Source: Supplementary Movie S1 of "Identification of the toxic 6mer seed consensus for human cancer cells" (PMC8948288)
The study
The authors put short interfering RNAs (siRNAs) into cultured human and mouse cancer cells. The siRNAs differ in their six-nucleotide seed (positions 2-7 of the guide strand), the part that pairs with target messenger RNAs. The authors ask how the seed affects the cells and which genes it acts on.

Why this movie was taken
It is one of three matching movies of HeyA8 cells, a human ovarian cancer line, each transfected with a different siRNA at 10 nM. This one received siNT1, the non-targeting control; the other two received siGGCAGU or siGGGGGC. There is no fluorescent marker: the image is greyscale transmitted light, apparently phase contrast from an IncuCyte live-cell imager. Single panel, field 1.70 x 1.27 mm, scale bar 300 µm. The printed clock runs from day 2, 0:14 to day 6, 0:14; about 25 distinct frames suggests one every 4 h or so. Whether the clock starts at transfection is not stated.

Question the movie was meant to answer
How do the number, shape and condition of HeyA8 cells given the control siRNA change, if at all, over these four days?

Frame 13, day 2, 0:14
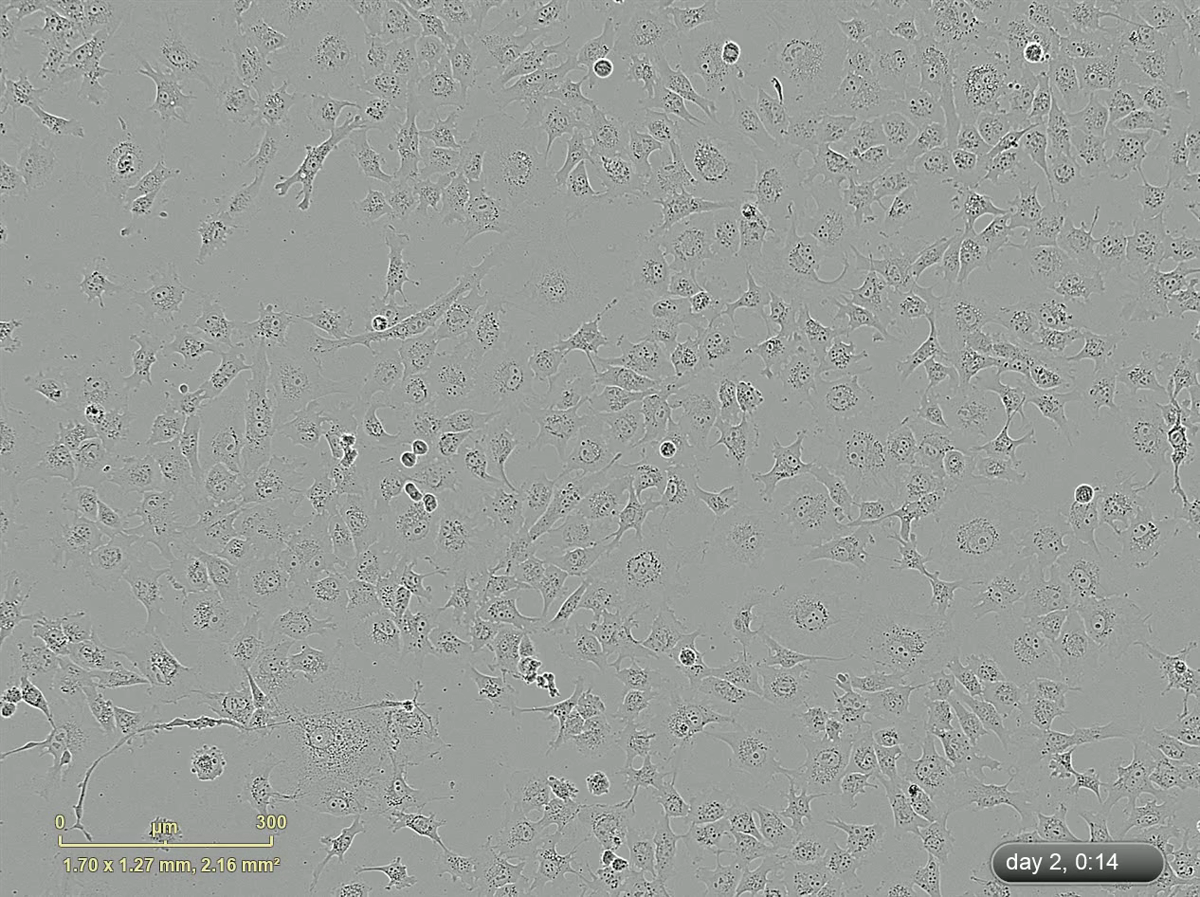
HeyA8 cells are adherent ovarian cancer cells that spread by pushing out thin actin-driven lamellae and gripping the substrate, then round up to divide and respread as daughters. The transfected siRNA should load into Argonaute proteins, where the guide strand's seed can pair with partly matching sites, mostly in messenger 3′ untranslated regions, and repress many genes as a microRNA does. In other work, seeds rich in G at their 5′ end kill cancer cells by silencing survival genes; siNT1's published guide instead begins its seed UAG [PMC6206098]. With no intended target, this culture tests whether transfection and a loaded control guide leave growth intact.

The population now looks largely healthy and subconfluent, and about four times as numerous as at the first scan two days ago (roughly 100 to 400 cells), so it has been doubling about daily. Most cells are flattened, polygonal or spindle-shaped, with granules, probably vesicles and lipid droplets, gathered around the nucleus and a thin, clear margin. They touch in many places but leave open substrate, so there is room to proliferate. A few are round and refractile; the close pairs are probably recent divisions, but one frame cannot separate mitosis from early death. Small clumps of shrunken, dark cells suggest limited background death. Scattered giant, very flat cells are probably polyploid, a common feature of cancer lines. At least one was already there, unusually large and vacuolated, among the barely spread cells of the first scan, so it is unlikely to be a product of the treatment.

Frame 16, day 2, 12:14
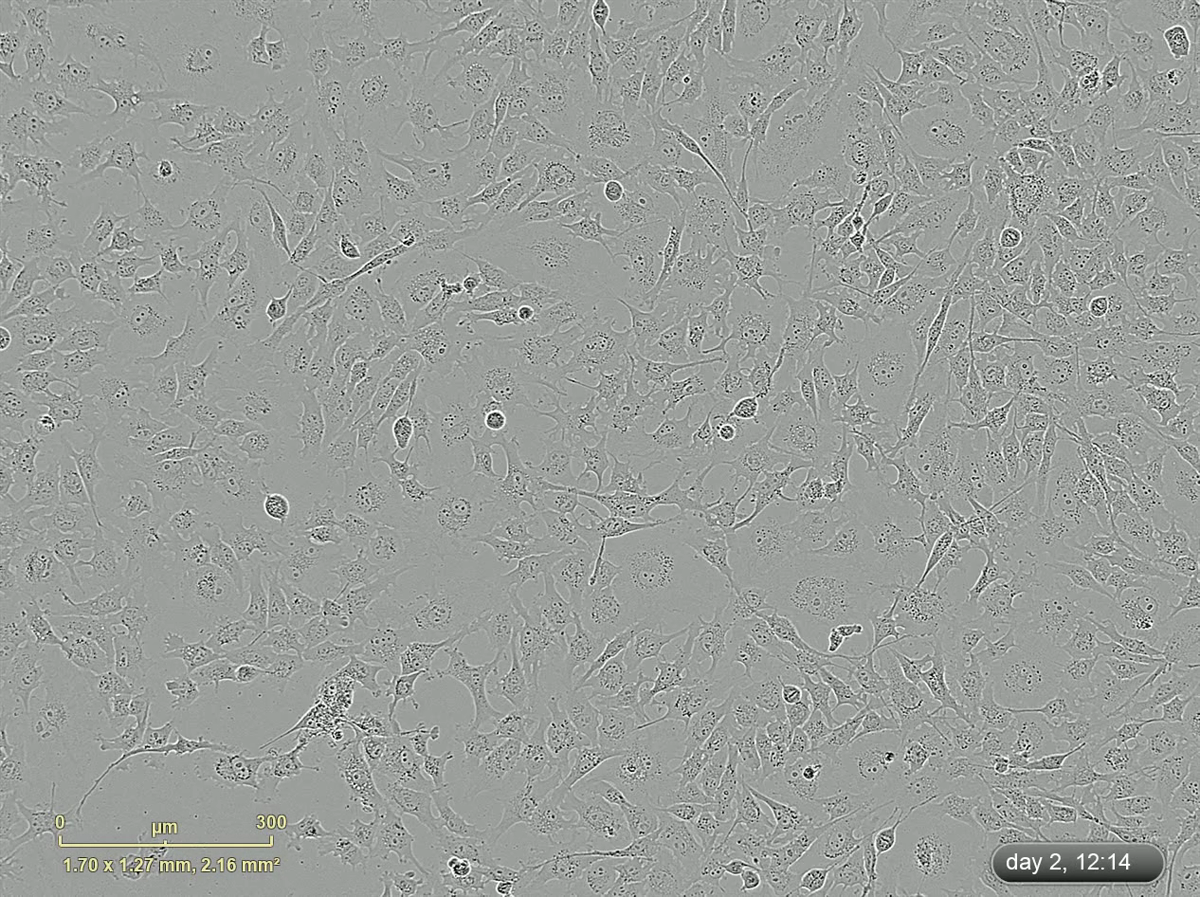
The control cells are proliferating and filling the open substrate: over 12 h the cells become visibly more numerous, and gaps narrow on both sides of the field, though a bare patch remains near one corner. The round cells that were ambiguous earlier now look mostly mitotic. They appear in different places at each time point, several carry a dark central bar like a metaphase plate, and some sit as tight pairs, as after cytokinesis. Mitosis usually lasts about an hour, so few should be caught twice at 4 h sampling. Dead clumps stay scarce, so division clearly outpaces death, with no sign that the loaded control guide is toxic.

As neighbours crowd in, more cells become narrow and spindle-shaped, lying in locally parallel groups, probably from contact guidance as spreading room shrinks. One giant flat cell beside the bare patch draws in within about 8 h, while several ordinary cells gather on and around it. The result is a granular heap in which more than one nucleus can be seen, so the mass is not the giant cell alone and its own state, retracted, overgrown or dying, cannot be read. Other giant cells remain spread.

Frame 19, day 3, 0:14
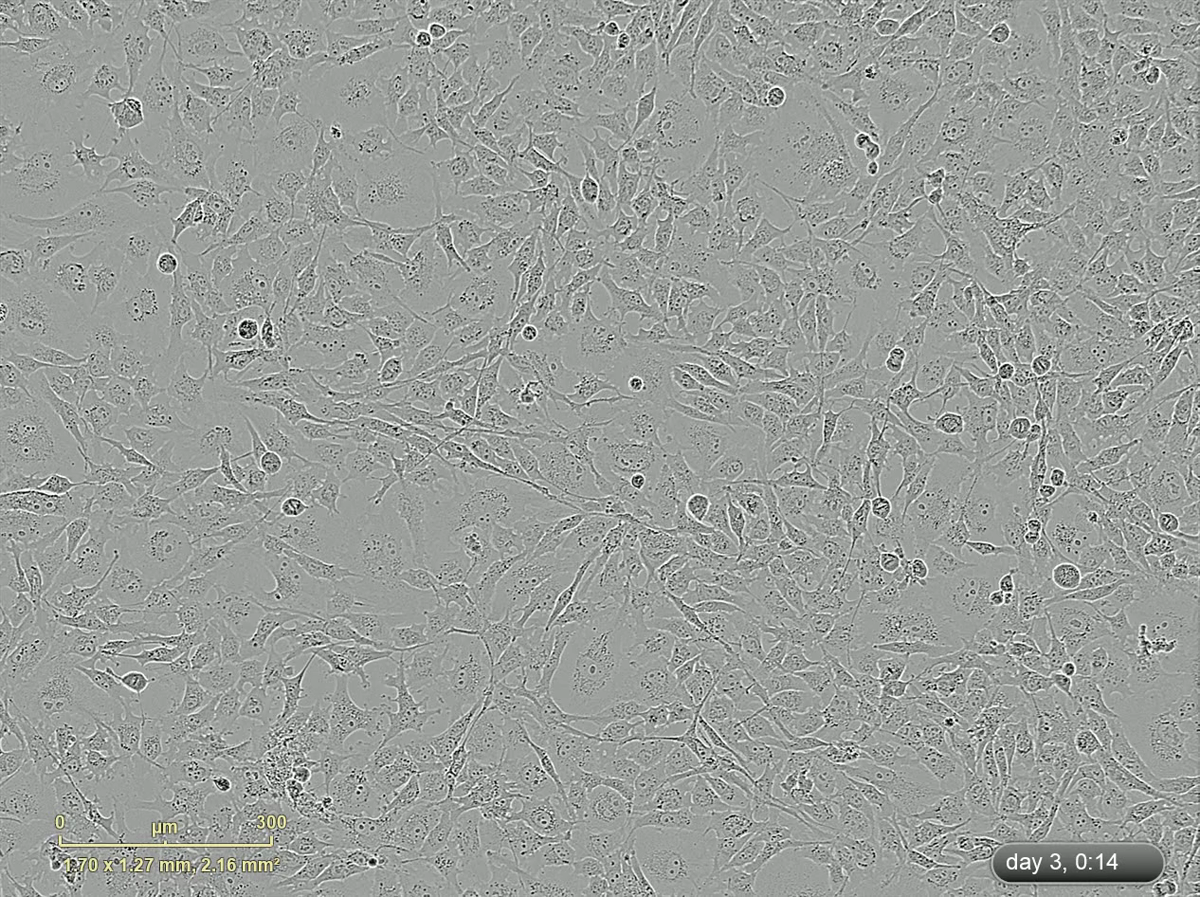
The control cells keep dividing and are now close to a continuous sheet. They have largely covered the bare patch near the corner, by migration as well as division, since cells shift substantially between time points. Round mitotic cells were sparse for most of the interval, then became clearly more frequent by its end, especially in the denser half of the field. Several show metaphase-like bars, and others are tight or figure-eight pairs, so many are completing division; this argues against a mitotic block. The rise may reflect partial synchrony or chance in a single time point. One unusually large round cell is probably a polyploid cell in mitosis.

Spindle-shaped cells now form longer aligned streams across the middle of the sheet, supporting contact guidance. The granular heap beside the former patch did not simply shrink: by 20:14 it had flattened again into a thin, coarsely granular layer with a clear lamella at one edge, and only then did round cells and dark, refractile fragments appear on it. Some of its cells were therefore still spreading while others probably died; whether the giant cell was among the dead is unclear. Another fragmented clump lies among giant cells, but such losses remain few against the growth.

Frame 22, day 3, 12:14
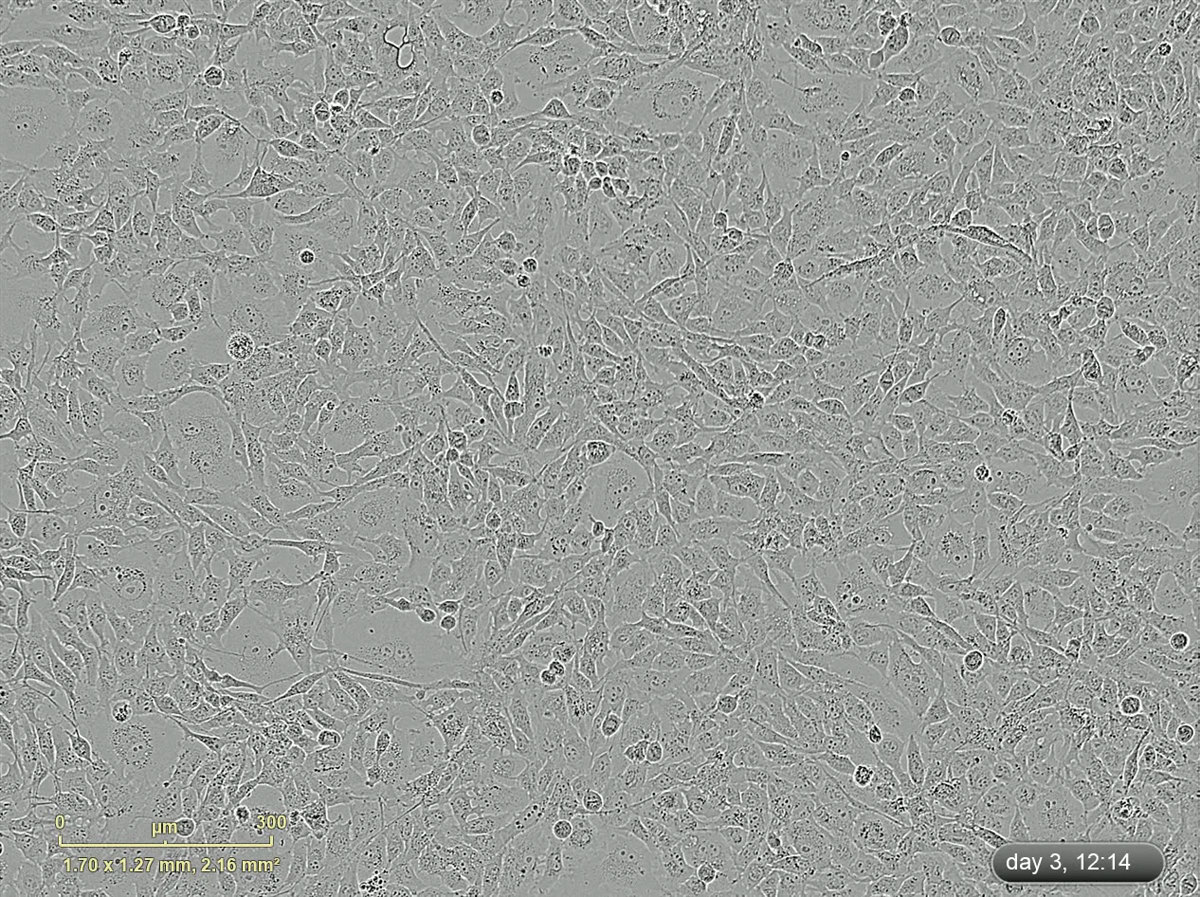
The control cells are still proliferating, and the sheet is becoming a crowded monolayer. Cells are more numerous and packed into smaller outlines, and many apparent gaps are actually thin lamellae of giant cells. Round cells, several with metaphase-like bars and others in tight pairs, recur at changing sites throughout, so contact has not yet visibly stopped the cell cycle. They stay about as frequent as after the earlier rise, or more so, instead of falling back, which fits a larger dividing population better than one synchronous burst.

The long central streams have loosened into shorter aligned groups among polygonal cells, so their alignment was transient: motile cells keep exchanging neighbours as new daughters wedge in. One refractile strand has persisted for about 8 h, probably where cells overlap or ride up on the sheet.

The heap beside the former patch disperses within 4 h: ordinary flat and spindle cells take over its place, with only small granular clumps left among them, probably debris that is detaching or being engulfed. One large, granular round cell appears to stay rounded for about 8 h, swelling slightly and shifting only a short way, which is too long for ordinary mitosis and suggests a delayed polyploid mitosis or death. It is an exception, with no widespread toxicity evident.

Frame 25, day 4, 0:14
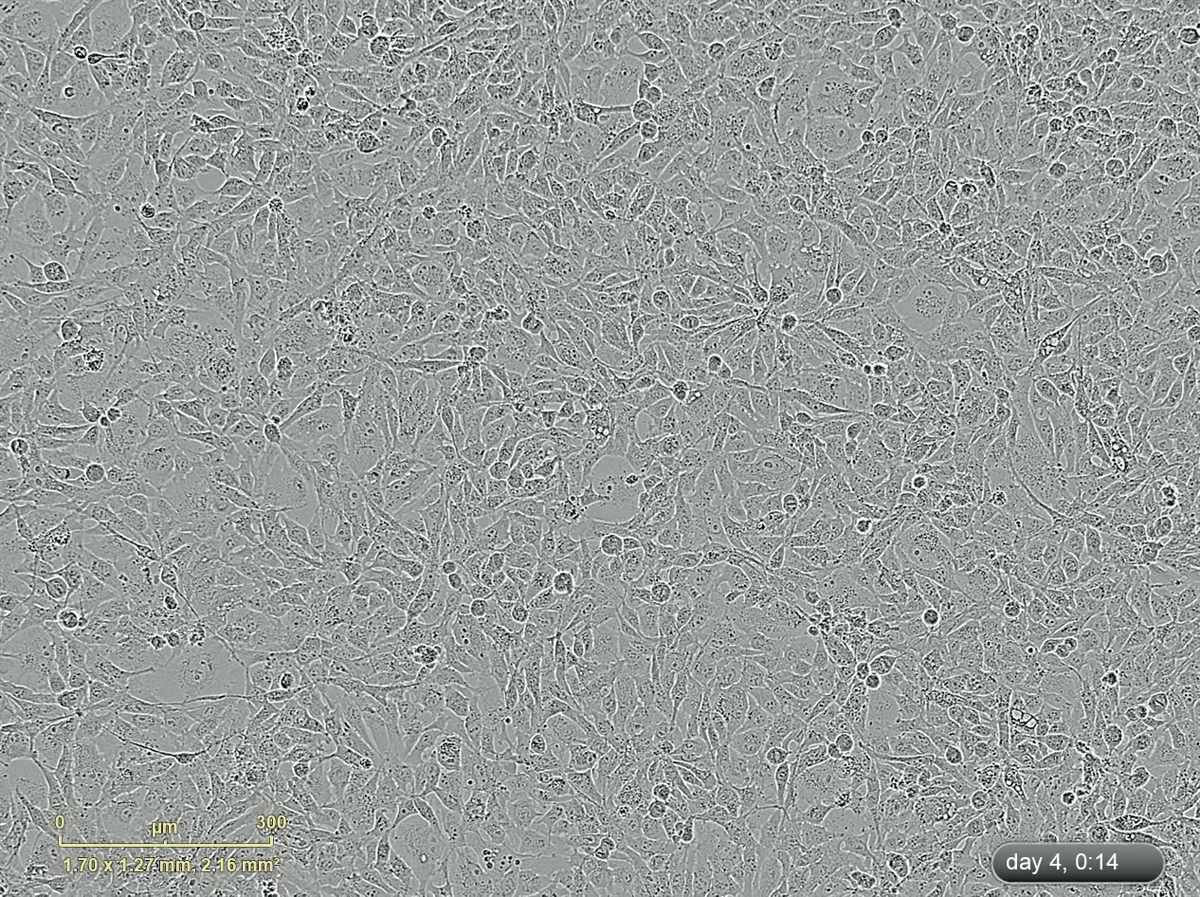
The control cells are still dividing although the sheet is now almost closed. Cell outlines are smaller, and round cells are more numerous, especially in the denser half. Their sites keep changing, and metaphase-like bars and tight pairs recur, so crowding has not visibly arrested the cycle and cells are not accumulating in mitosis. Giant cells' clear lamellae are now harder to find, probably because neighbours squeeze or overlap them.

Crowding has also produced a new arrangement: around a few points, most strikingly above the centre, elongated cells radiate like spokes from a small knot of compact or round cells. Probably they pull on a shared adhesion point where cells pile up, though chance packing could contribute. The earlier refractile strand has dispersed, so that ridge was temporary.

The large granular round cell became an irregular granular clump, favouring death over delayed mitosis. Dark fragments and bubbly, vacuole-like patches are somewhat more common, but losses remain minor against growth.

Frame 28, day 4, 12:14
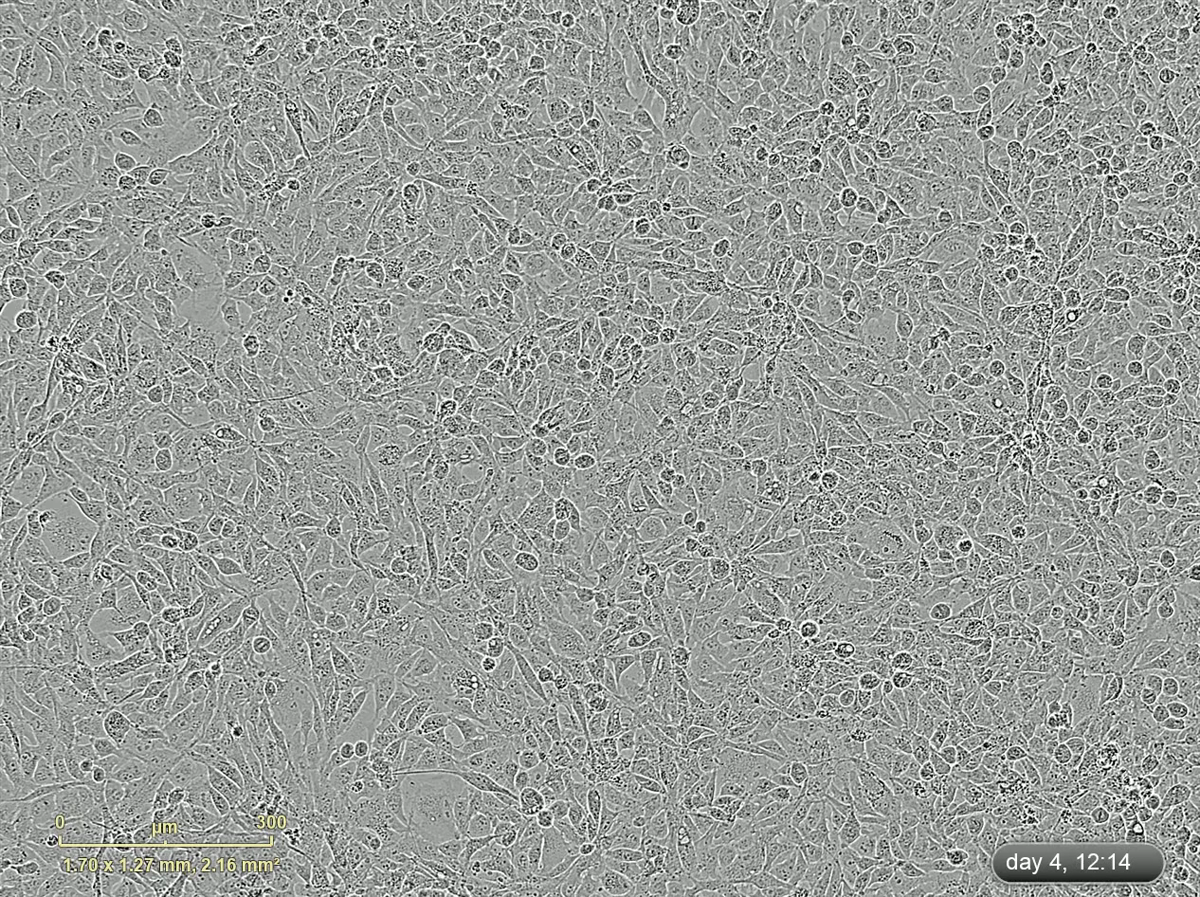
The control cells are still adding to an already crowded sheet, so density has not yet visibly shut down growth. Outlines become smaller, most clearly in the denser half, where round cells are now much more frequent. Their sites keep changing and tight pairs recur, so many are probably dividing. Others are granular and less refractile, without a clear metaphase bar, and may be interphase cells squeezed out of full spreading; counting round cells would now overestimate mitosis.

The radial arrangement above the centre loosened within about 4 h, leaving a weaker granular knot nearby, while a new one has formed in the denser half, where a long strand of elongated cells ends in a refractile cluster. That strand persisted for roughly 8 h, suggesting sustained tension or overlap rather than chance packing. A giant cell beside it survives, its clear margin narrowed by neighbours.

Granular debris has gathered near one lower corner, but death remains local, probably from crowding.

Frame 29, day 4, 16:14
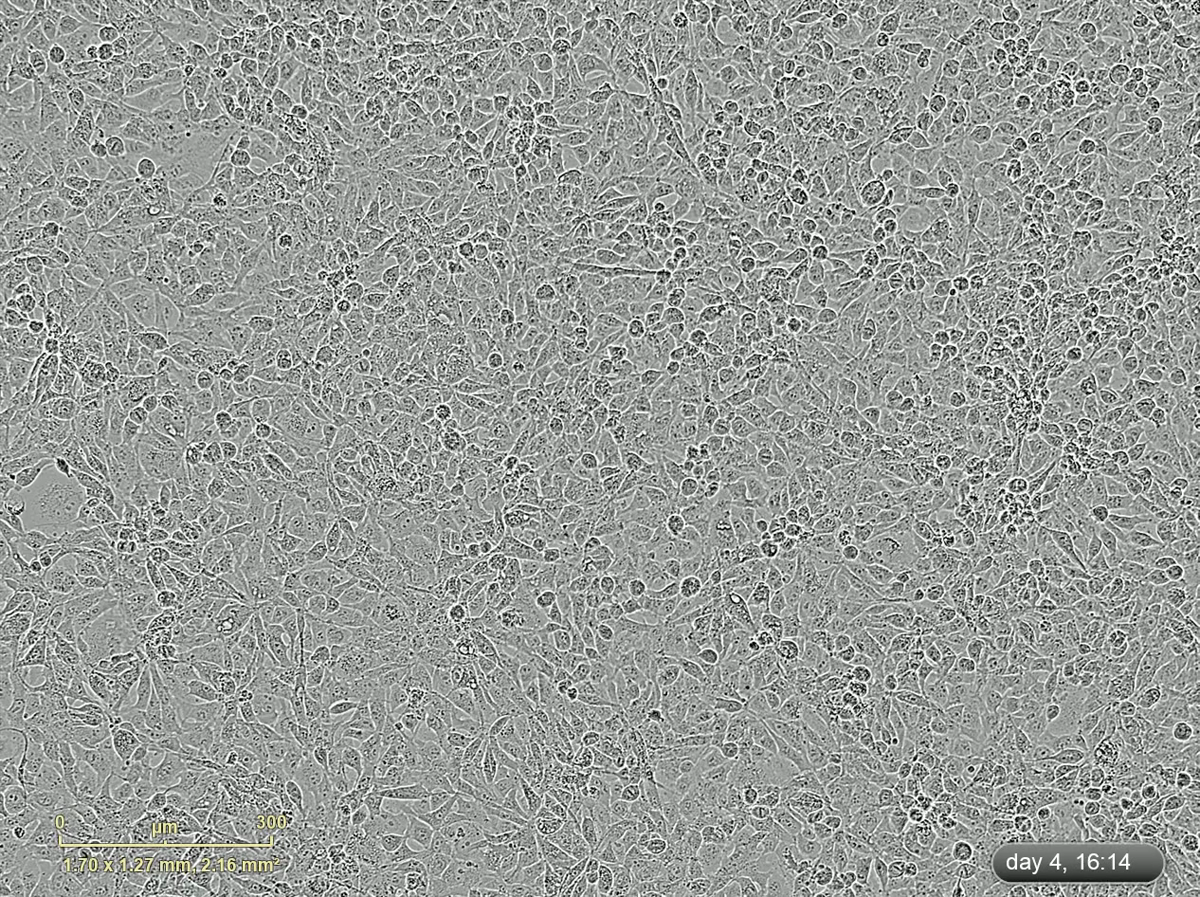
The control cells are now piling up as well as packing tighter, so the flat sheet is beginning to buckle into local clumps. In the denser half, the long strand that ended in a refractile cluster has shortened and broken up within 4 h, and several granular, overlapping heaps now lie around its former path. Probably contractile cells drew the strand in while growth left less substrate to hold them. The weaker knot to its left has dispersed, so these tension points remain temporary.

Round cells stay abundant but increasingly sit in grape-like groups of three or more. A few show metaphase-like bars or tight pairs, so division continues, but many are probably crowded cells that cannot spread.

Giant cells vary: one keeps its place below the heaps, while the one beside the old strand is no longer distinct, perhaps overgrown. The debris near the lower corner has largely dispersed, so no spreading death is evident.

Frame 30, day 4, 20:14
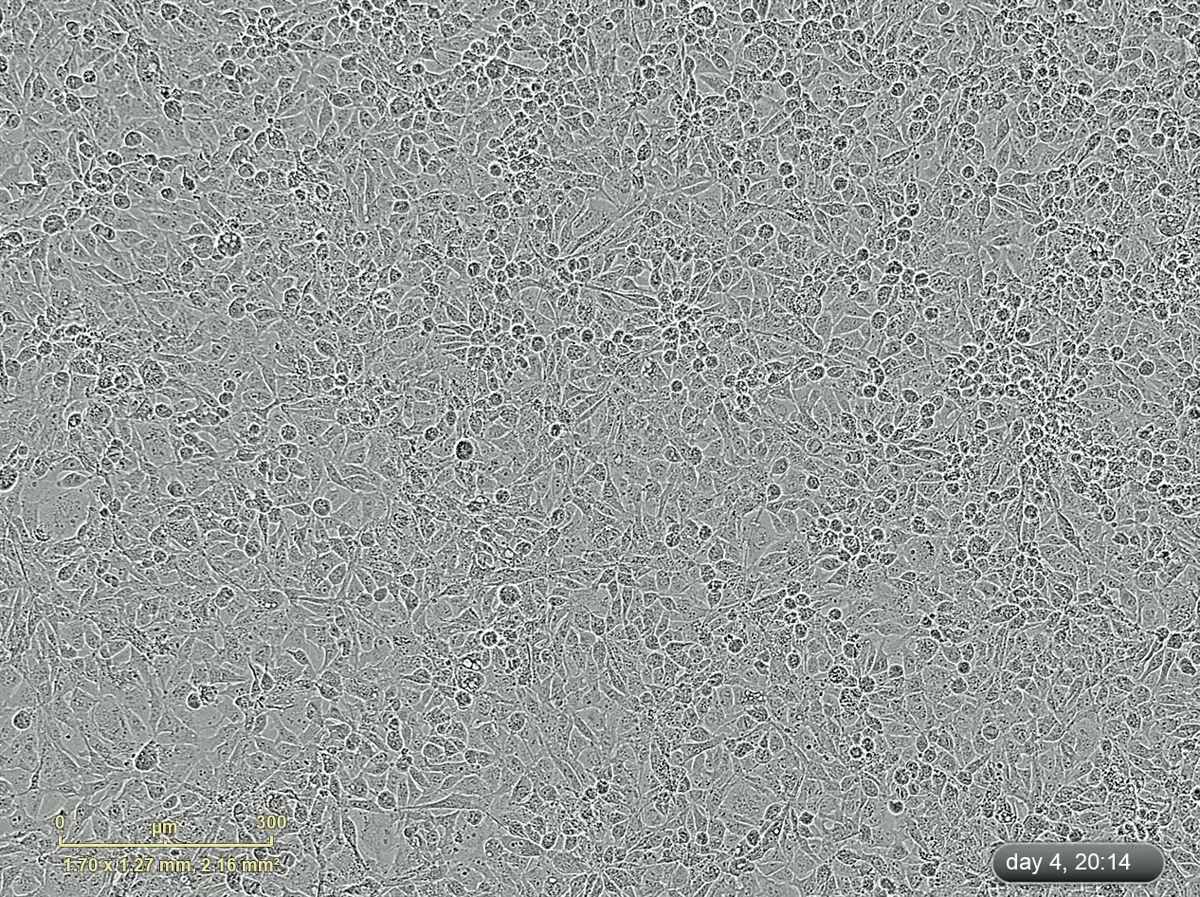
The control cells keep piling up, and the heaps now outlast the earlier tension points. In the denser half, the separate granular heaps have spread into a broader, almost continuous ridge of overlapping round and refractile cells within 4 h, instead of dispersing as the knots did. Growth probably leaves too little substrate there, so cells round up or climb over their neighbours, though loosely attached dying cells may contribute to the granularity.

Elsewhere the sheet keeps rearranging: round cells and converging spindle cells have formed a new cluster near the centre, and a small rosette has appeared above the ridge, consistent with contractile cells pulling on shared points. A few cells left of the ridge show metaphase-like bars, so division continues despite crowding.

The giant cell left of the ridge and another near the opposite edge remain spread. Bubbly, vacuolated cells are scattered, probably stressed or dying, but no cleared areas suggest widespread loss.

